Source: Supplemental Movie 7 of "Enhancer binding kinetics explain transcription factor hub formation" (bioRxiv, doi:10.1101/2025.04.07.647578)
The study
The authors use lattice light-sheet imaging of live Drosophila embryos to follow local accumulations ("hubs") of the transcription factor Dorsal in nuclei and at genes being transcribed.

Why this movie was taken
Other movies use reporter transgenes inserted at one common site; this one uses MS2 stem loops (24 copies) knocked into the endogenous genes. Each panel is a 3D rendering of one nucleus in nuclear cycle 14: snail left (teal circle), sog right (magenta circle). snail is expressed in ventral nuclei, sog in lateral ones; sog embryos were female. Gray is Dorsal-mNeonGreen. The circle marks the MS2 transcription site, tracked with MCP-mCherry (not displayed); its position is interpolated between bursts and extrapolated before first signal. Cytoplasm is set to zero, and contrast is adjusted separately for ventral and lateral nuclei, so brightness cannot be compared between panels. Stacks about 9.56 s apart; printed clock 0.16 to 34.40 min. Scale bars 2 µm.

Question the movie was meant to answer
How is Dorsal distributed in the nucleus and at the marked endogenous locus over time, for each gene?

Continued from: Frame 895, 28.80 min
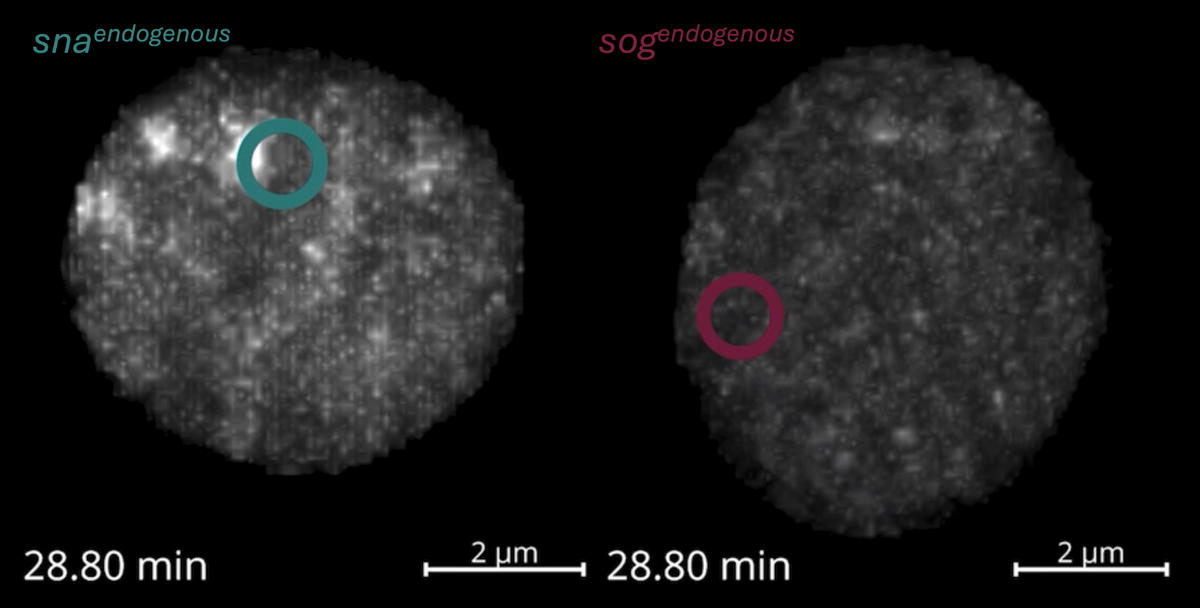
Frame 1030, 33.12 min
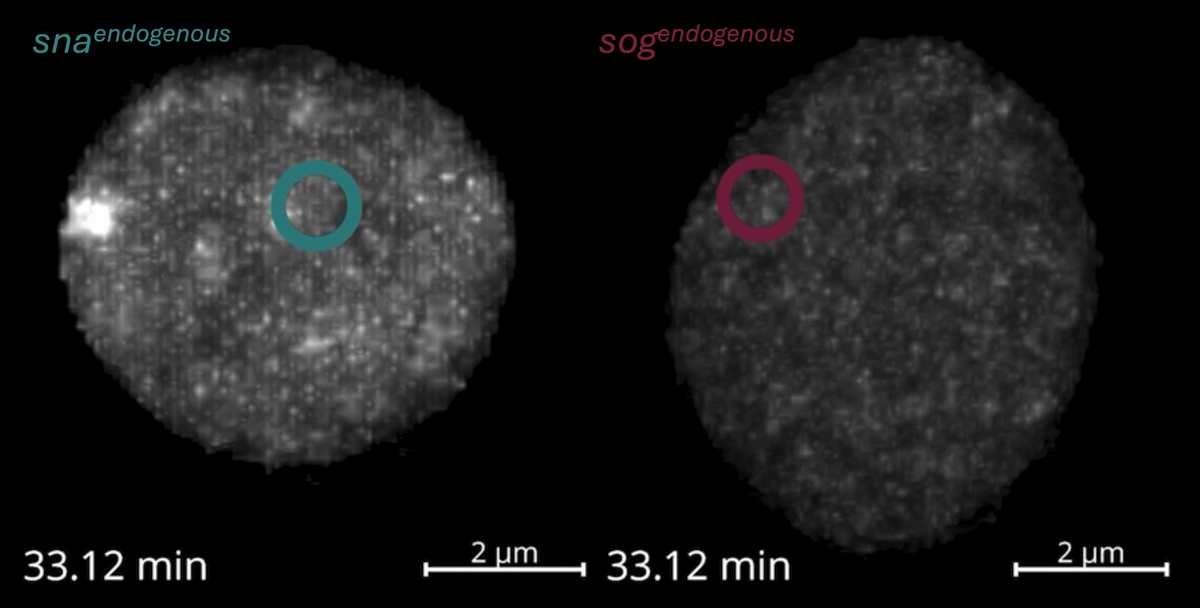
The ventral nucleus keeps rebuilding Dorsal at snail, briefly, even as its other accumulations fade and return. Snail is near the nuclear average at 29.44 min, holds a compact cluster on one side at 30.24, and by 30.56 fills with fine Dorsal spots at about 1.6 times the typical level. Signal is moderate at 30.88, falls to Dorsal-poor at 31.52, and leaves only a small edge spot at 31.68. By 32.32 min Dorsal again fills most of the marker, which has moved only about 0.2 µm, and this is among the densest regions in an otherwise more even nucleus. It thins again by 33.12. Probably Dorsal repeatedly binds and leaves snail or adjoining chromatin, though shifts in depth or tracking could contribute.

The far nuclear edge, dense at 29.44 min, disperses by 31.68, yet holds a very bright compact accumulation by 33.12, about 2.8 µm from snail. This supports repopulation of favoured chromatin beyond snail.

In the lateral nucleus, sog's position moves about 3 µm between 30.24 and 30.88 min, ending in two equal steps of about 1.4 µm. That is too far for ordinary chromatin motion and looks like interpolation between two separately detected signals. Sog gains only weak, single-stack rises by 33.12, with no clear hub.

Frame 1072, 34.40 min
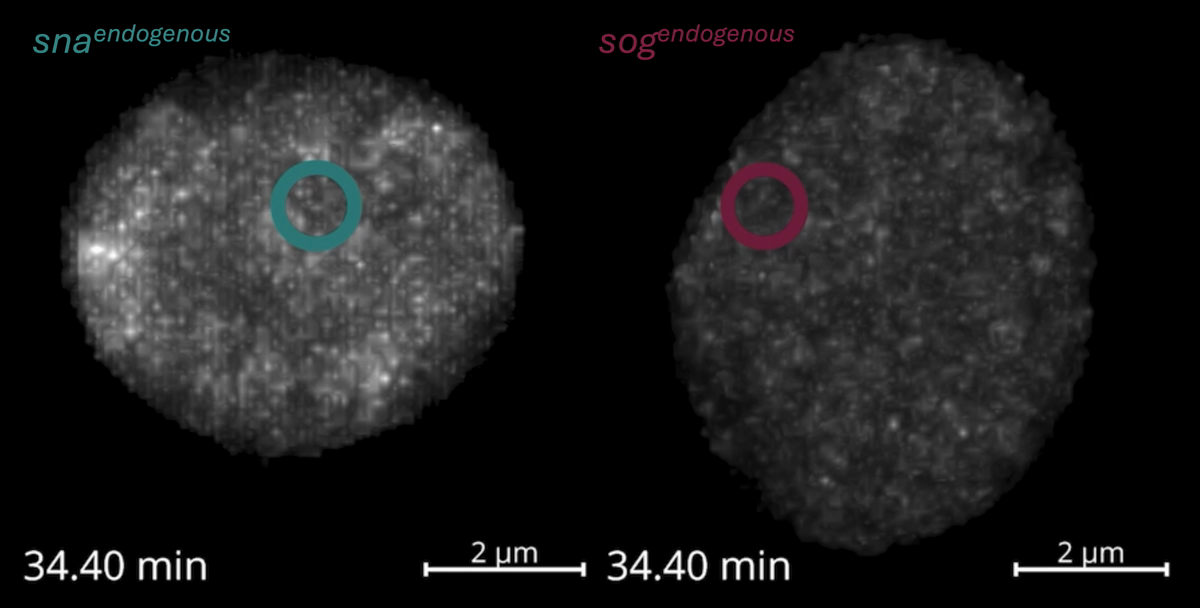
The ventral nucleus disperses its dominant Dorsal accumulation without rebuilding a hub at snail. The bright cluster at the far edge enlarges at 33.28 min, stretches along the margin by 33.60, and stands with a second patch about 1.4 µm away at 33.76. It then breaks into weaker pieces, leaving only a small remnant by 34.40. Lasting at least 40 s before breaking up, it again suggests longer Dorsal retention at some peripheral chromatin, probably ending as molecules unbind and redistribute.

Snail's marker stays near the nuclear average for Dorsal. A cluster overlaps the marker's edge at 33.76 min, lies just outside at 33.92, and is gone by 34.40. Because the marker stays fixed while the nuclear outline shifts, its position is probably not updated by MS2 signal, so a real contact could be offset or missed.

In the lateral nucleus, sog moves about 0.8 µm along the margin and largely back. Small spots inside it at 33.76 and 34.24 min do not last. The movie thus ends with no hub at snail, after minutes of enrichment earlier in the cycle, and with no sustained hub ever seen at sog.

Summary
Dorsal enters nuclei in amounts that reflect dorsoventral position, then binds target chromatin. From other work, high Dorsal supports snail and lower Dorsal supports sog [PMC11330768]. Here the ventral nucleus doubles its Dorsal signal by about 2.7 min, and its outline doubles in area by 4.96, probably through post-mitotic import and growth. Its Dorsal forms large accumulations that often reshape or vanish within one stack, though some edge patches last or recur for minutes.

At snail, contact is uncertain until 3.52 min. Then Dorsal stays enriched almost continuously to about 21 min, averaging 1.5 times the typical nuclear level, in dense pulses (5.12–5.76, 6.08–6.88, 7.68, 11.20, 13.44, 16.00–17.44, 19.20–20.64) separated by thin spells of one or two stacks. After about 22 min enrichment is weak and intermittent, with short peaks at 26.40–27.04, 30.56 and 32.32.

The lateral nucleus has finer texture that evens out by 15.68 min. Sog is on average no richer in Dorsal than the rest of its nucleus. It is modestly enriched, intermittently, from 8.32 to 11.20 min, most compactly at 8.96, and briefly near 13.6 and 18.4. Probably mobile Dorsal binds and leaves chromatin repeatedly, as Bicoid and Zelda do in this embryo [PMC6307861], so a hub can outlast its molecules.

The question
The movie answers partly. Dorsal is unevenly distributed in both nuclei, more coarsely in the ventral one. At snail, a fluctuating hub is present for most of 3.84–21.28 min, then becomes intermittent. At sog, Dorsal stays mostly at the nuclear average, with modest contact around 8–11 min along a partly interpolated path. Dense clusters also form far from both genes, so single overlaps mean little. In this study's reporter movie, hunchback, a non-target, also meets Dorsal, but never among the top tenth of nuclear positions for more than 8 stacks in a row; snail reaches 20 there and 21 here. Limits are one nucleus per gene, projection through depth, interpolated positions, no displayed MCP, and separate contrast, so comparing the genes' absolute hub strength or linking hubs to bursts is not possible here.

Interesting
1. An edge accumulation 1 to 2.5 µm from snail is present in most stacks from about 19.8 to 24.2 min, drifting along the edge, and similar ones stand out at 28.8–29.8 and 32.96–33.76. It may be another Dorsal target, the other snail copy on the homologous chromosome, or favoured chromatin. Retention is fairly certain, identity is a guess. Test by tagging both snail copies in different colours, or loci such as twist.

2. Ventral Dorsal signal roughly halves between 3 and 20 min and then holds, while the lateral signal halves from the start, more slowly later. The strong phase at snail ends near the time the ventral level stops falling. Bleaching, export, or dilution as nuclei lengthen could explain the dimming, and bleaching alone would not obviously stop at 20 min. Test with reduced illumination, bleaching controls and altered Dorsal dose.

3. Dense clusters reappear at snail's position at 26.40–27.04 min while its marker hardly moves, probably during a silent spell. Hubs may therefore form without detectable transcription. I am unsure, since MCP is not shown. Test with visible MCP and a burst-independent locus tag; at sog, the same tag with Zelda depletion would show whether its contacts are truly weak or only missed.

